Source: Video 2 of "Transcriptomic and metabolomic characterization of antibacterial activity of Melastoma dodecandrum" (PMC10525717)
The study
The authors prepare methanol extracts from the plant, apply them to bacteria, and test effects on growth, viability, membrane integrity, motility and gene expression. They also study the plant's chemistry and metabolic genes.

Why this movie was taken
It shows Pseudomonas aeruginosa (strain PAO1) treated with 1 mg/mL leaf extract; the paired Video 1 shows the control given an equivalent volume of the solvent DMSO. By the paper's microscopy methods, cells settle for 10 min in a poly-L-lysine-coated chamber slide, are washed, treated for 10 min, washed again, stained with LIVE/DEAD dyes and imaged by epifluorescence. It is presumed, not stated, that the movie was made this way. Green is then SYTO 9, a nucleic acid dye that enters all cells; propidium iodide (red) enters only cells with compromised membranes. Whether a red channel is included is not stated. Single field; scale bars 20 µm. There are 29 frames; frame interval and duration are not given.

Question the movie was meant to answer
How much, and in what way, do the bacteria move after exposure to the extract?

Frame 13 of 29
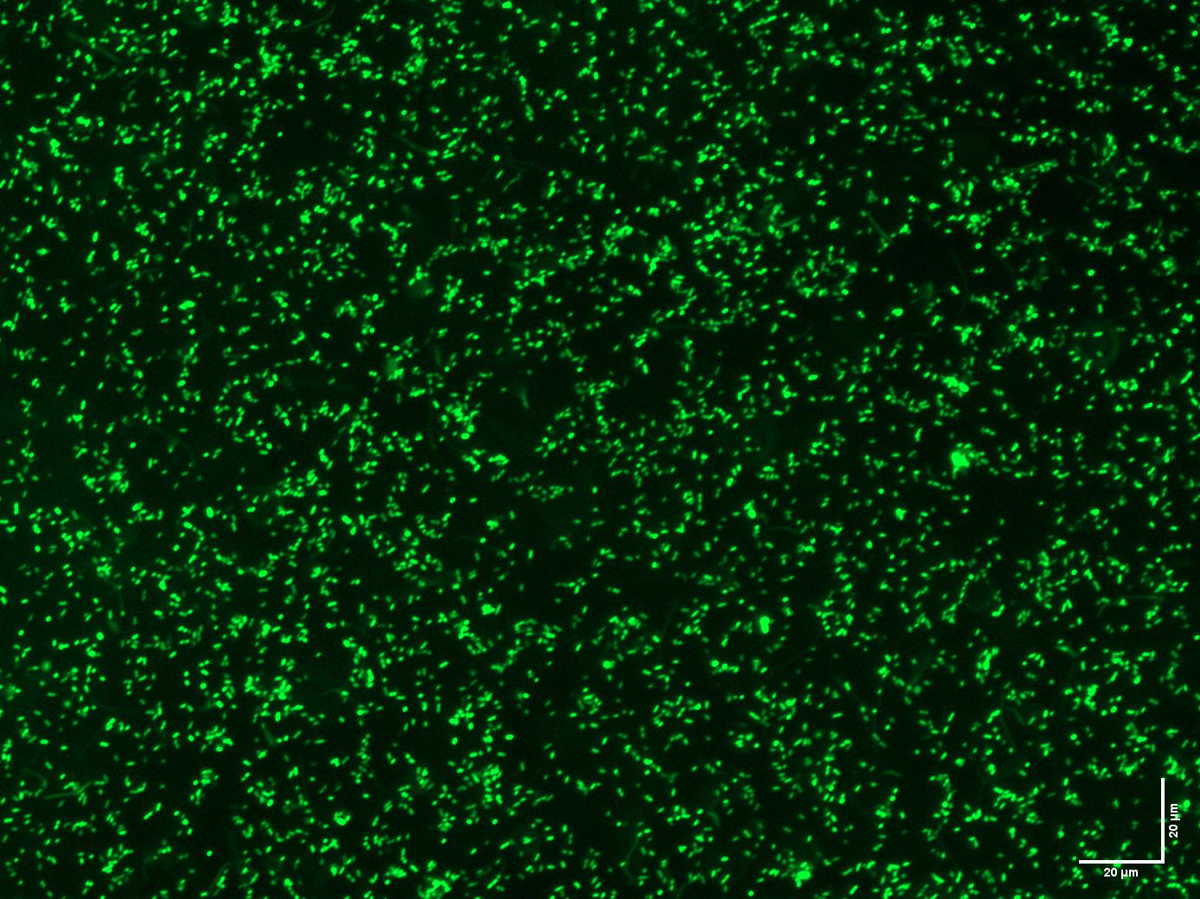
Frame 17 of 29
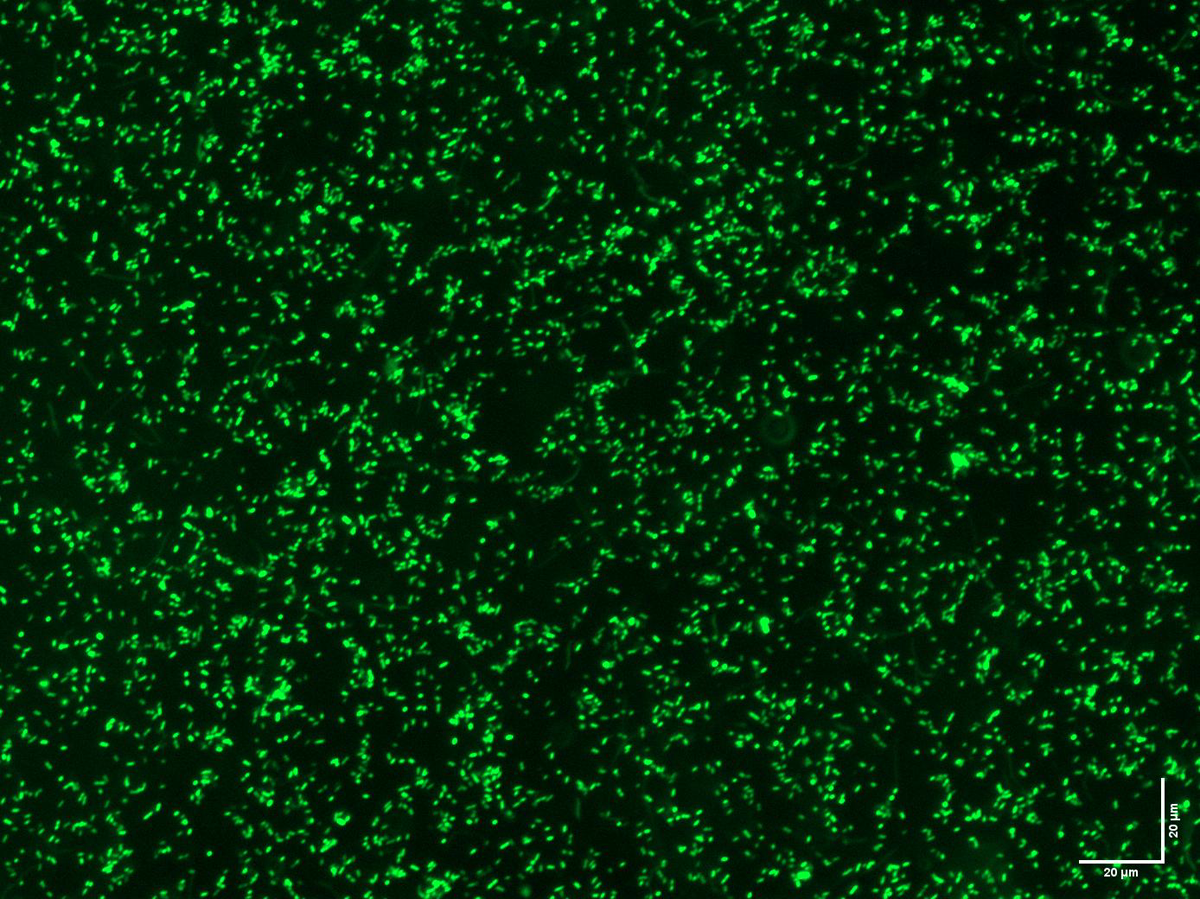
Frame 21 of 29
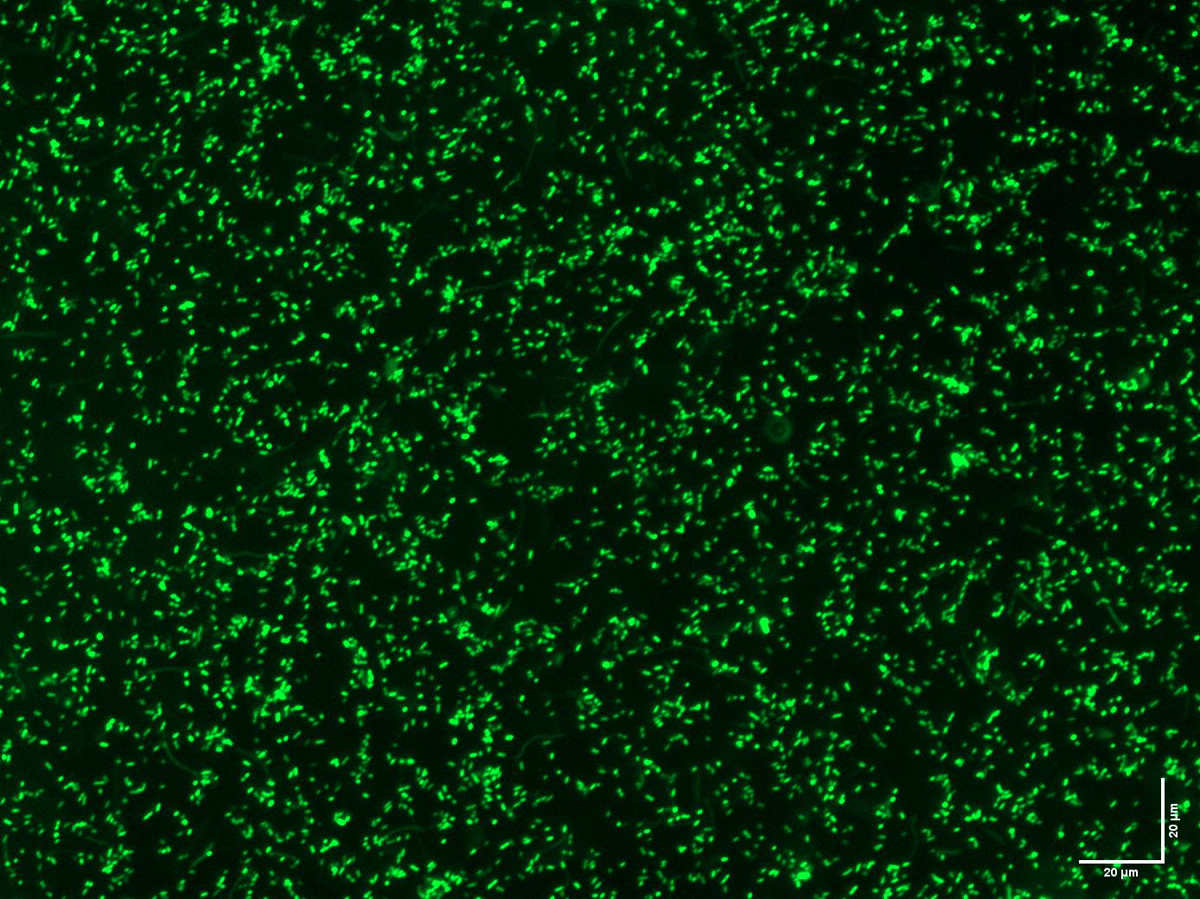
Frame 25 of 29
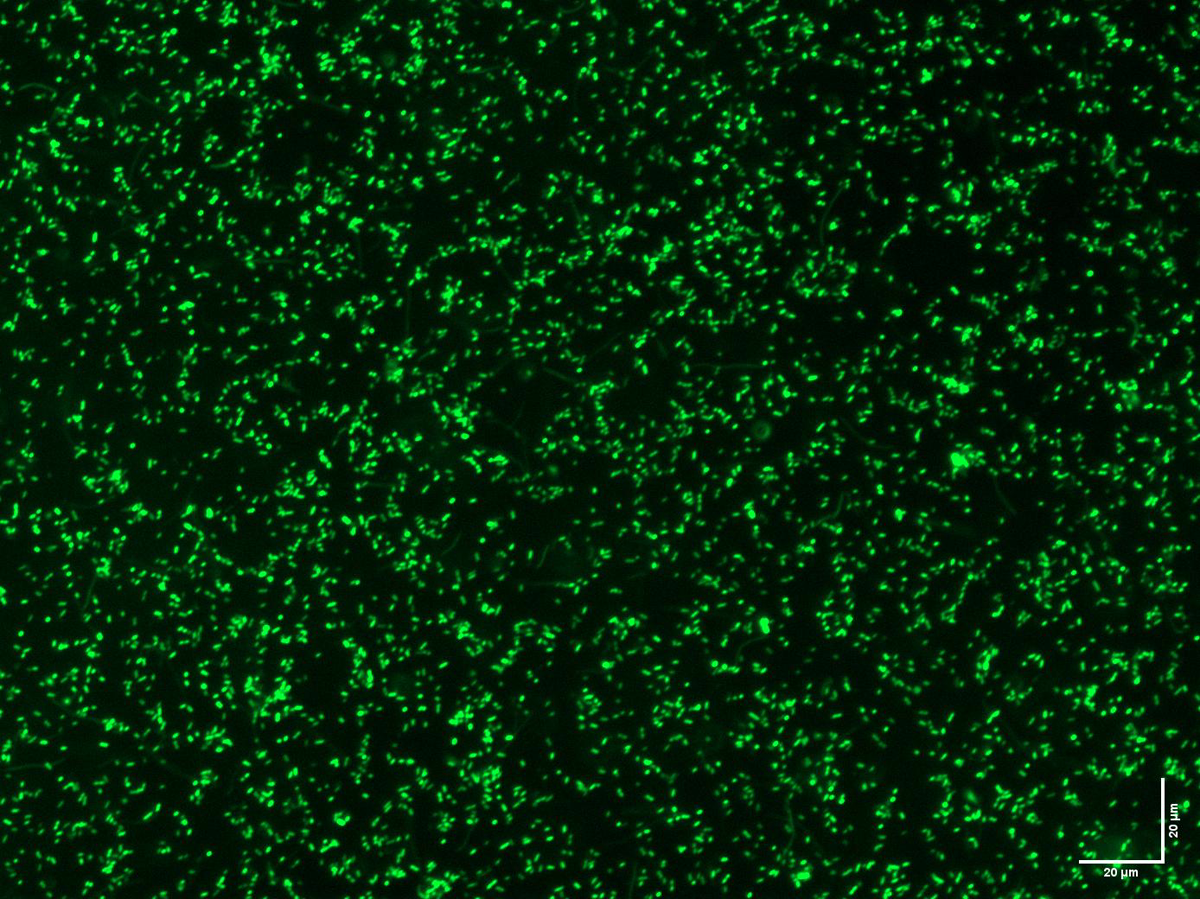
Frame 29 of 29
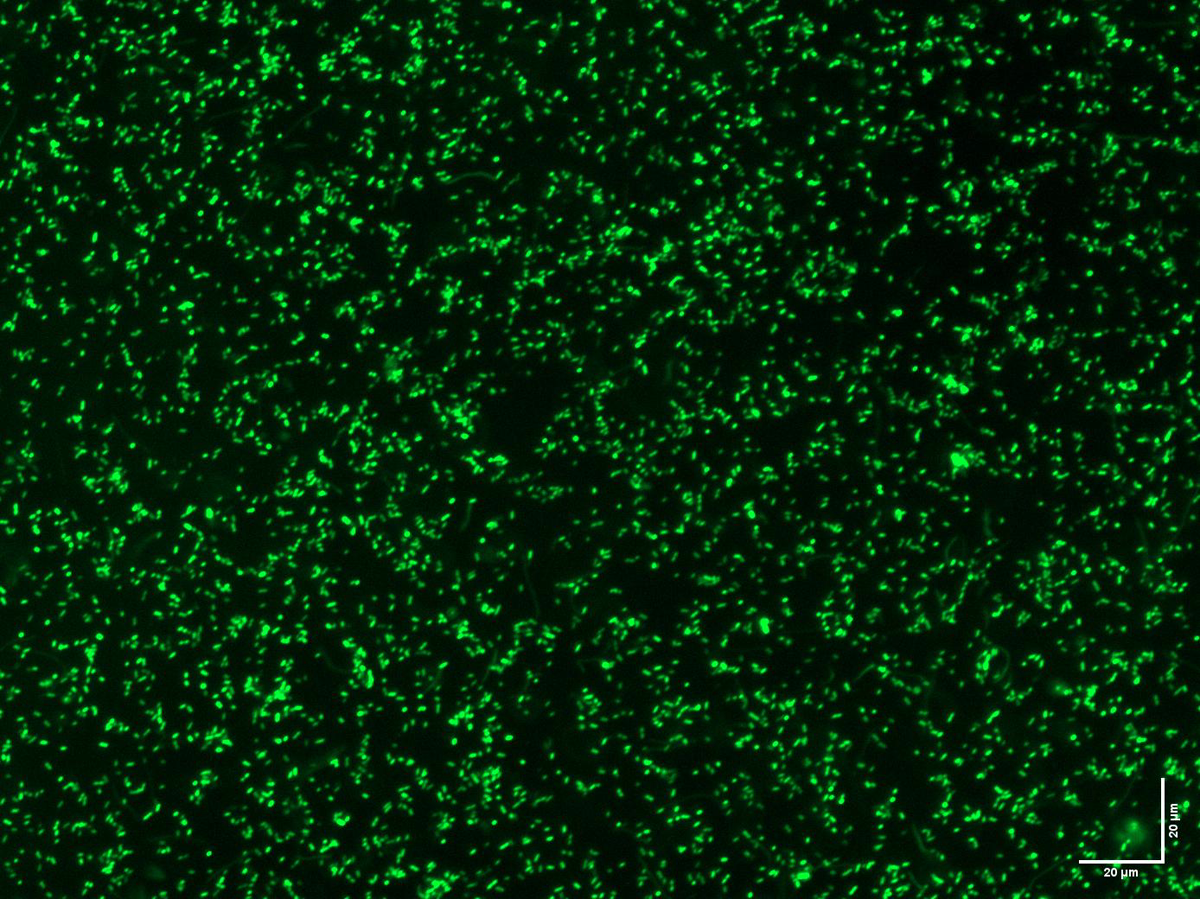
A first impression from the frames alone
A suspended body sinks passively and may be a single unattached cell that is not swimming. Seen: a bull's-eye defocus ring gradually shrinks and brightens into a compact spot by about frame 27, with only slow sideways drift. Established: a compact source out of focus gives such a ring. The notes call it a clump, but its small final size leaves a single cell or a few cells possible. Why it matters: surface-held rods cannot separate adhesion from motor failure, whereas an unattached cell that only drifts is not being held by polylysine, so it points toward a failed or absent motor. One body is weak evidence, and non-motile cells also occur in untreated cultures.

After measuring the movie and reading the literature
One drifting speck settles among still-swimming bacteria
One blurred ring in the treated movie really is a small free-floating body that comes into focus while drifting without obvious swimming, and it may be one or a few bacteria, but neighbours still swim and blurred rings also occur in the solvent control, so it does not show that the extract stops the swimming motor.

What could not be tested comes first. Frame interval, depth calibration and the frequency of free non-swimmers in the two treatments are unknown, so this movie cannot say why the body is not swimming.

The event itself is real, for one body. In the extract-treated field a bull's-eye ring right of centre closes from 21 px at frame 14 to about 1 px at frame 28, in 13 of 15 steps, while attached rods stay still and sharp. From frame 14 its sideways motion cannot be told from diffusion (exponent 1.21, p 0.17). That supports an unattached body coming into focus passively. Calling it sinking rests on the inverted microscope.

Two measurements complicate this. A ring traceable over frames 1-13, probably the same body, travels in a directed way (exponent 1.85), and total light falls from above 30,000 to about 20,000 by frame 18. Flow could explain the first, since all three tracked rings drift right, but step correlations are mixed and uniform flow is not shown. Identity across those frames is uncertain.

In focus the spot has 2.3-2.4 times the light and about twice the area of a median isolated rod, in the top tenth of 193. One large or dividing cell, a few cells, or stained debris all fit. Ring closure relative to diffusion resembles published settling of single E. coli, to order of magnitude only.

The proposed link to a failed motor is not supported. The same field has many swimmer-like streaks, median 22 per frame. Two of three tracked rings first left focus, then returned and hopped 3-8 um per frame, more than diffusion predicts; swimming, collision or swapped identity could explain that, but slow drift alone does not prove a dead motor. The DMSO control also has rings, one fitted over five frames, though none was followed down into focus. Its crowding prevents a rate comparison, and the automatic detector's zero there is meaningless. A published untreated population also held a few non-motile cells.

The paper reports reduced motility from these videos and from agar assays in Fig. 2; its supplement has no motility microscopy, and no settling body is mentioned. Settling of single bacteria into focus is known.

Conclusion: observation confirmed in one body; unattached and possibly single-cell is plausible; extract-caused motor failure is untested and unlikely to be learned from it. Low interest. The deciding test is counting free non-swimmers in treated and DMSO suspensions on uncoated glass at known frame interval.

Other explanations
(1) Ordinary non-motile cell or cluster unrelated to extract: about 65%. For: rings in DMSO (1 fitted over 5 frames, more by eye); an untreated P. aeruginosa study saw a few non-motile cells, <2%. Against: no DMSO descent followed. (2) Extract-stopped motor: about 8%. For: paper reports lower motility. Against: swimmer-like streaks abundant in the same treated field, median 22/frame, range 7-31. (3) Motile but pausing or weakly swimming cell or cluster: about 15%. For: 2 of 2 other tracked rings changed height both ways and then hopped 3-8 um/frame, beyond about 1.5 um expected by diffusion; body 1's early leg is directed. Against: hops read by eye, collision or identity swap possible; no hop by body 1 by f29. (4) Debris or DNA aggregate: about 20% as identity (overlaps with 1). (5) Focus or stage change: about 1%; rods stay sharp. (6) Dust or reflection: about 1%; it moves and ends as a compact bright spot.

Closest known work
Nearest: PMC10383686 (opened passages), single E. coli timed settling into focus on the lower surface, 0.108 um/s, D 0.19 um2/s; same event, different species, no extract. PMC6759568 (opened passages), P. aeruginosa drifting non-motile tracks separated from swimmers, <2% non-motile cells, motABCD mutant all non-motile; same distinction, no extract. PMC4557086 (opened passages), ring size gives depth of a defocused particle; same optics. PMC3909247 (opened passages), 3D P. aeruginosa swimming with Brownian part and sedimentation. PMC5767302 (abstract only), a plant fraction lowers PAO1 swimming and swarming. Left as new: only one uncounted instance in an extract-treated field, with no established link to extract.

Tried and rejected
Automatic ring detector: 0-2 rings per sampled treated frame, 0 in DMSO; it missed rings visible there in about threefold higher background variation, so not evidence of absence. Streak counts 22 treated vs 11 DMSO run opposite to the paper and to the eye; the DMSO field is so crowded that the threshold rises, so unusable as a comparison. Common-flow test by step correlation: mixed, does not establish flow. DMSO descent search in two areas: none followed. First ring fit locked onto rods, replaced by a check. Body-1 D, slope and plot after f10 in a check used wrong columns, replaced by a check. Spot sizes in a check merged with rods, replaced by a check. Diffusion estimates vary: body 2 gave 1.3 and body 3 0.68 um2/frame, partly drift. No speed per second is claimed.

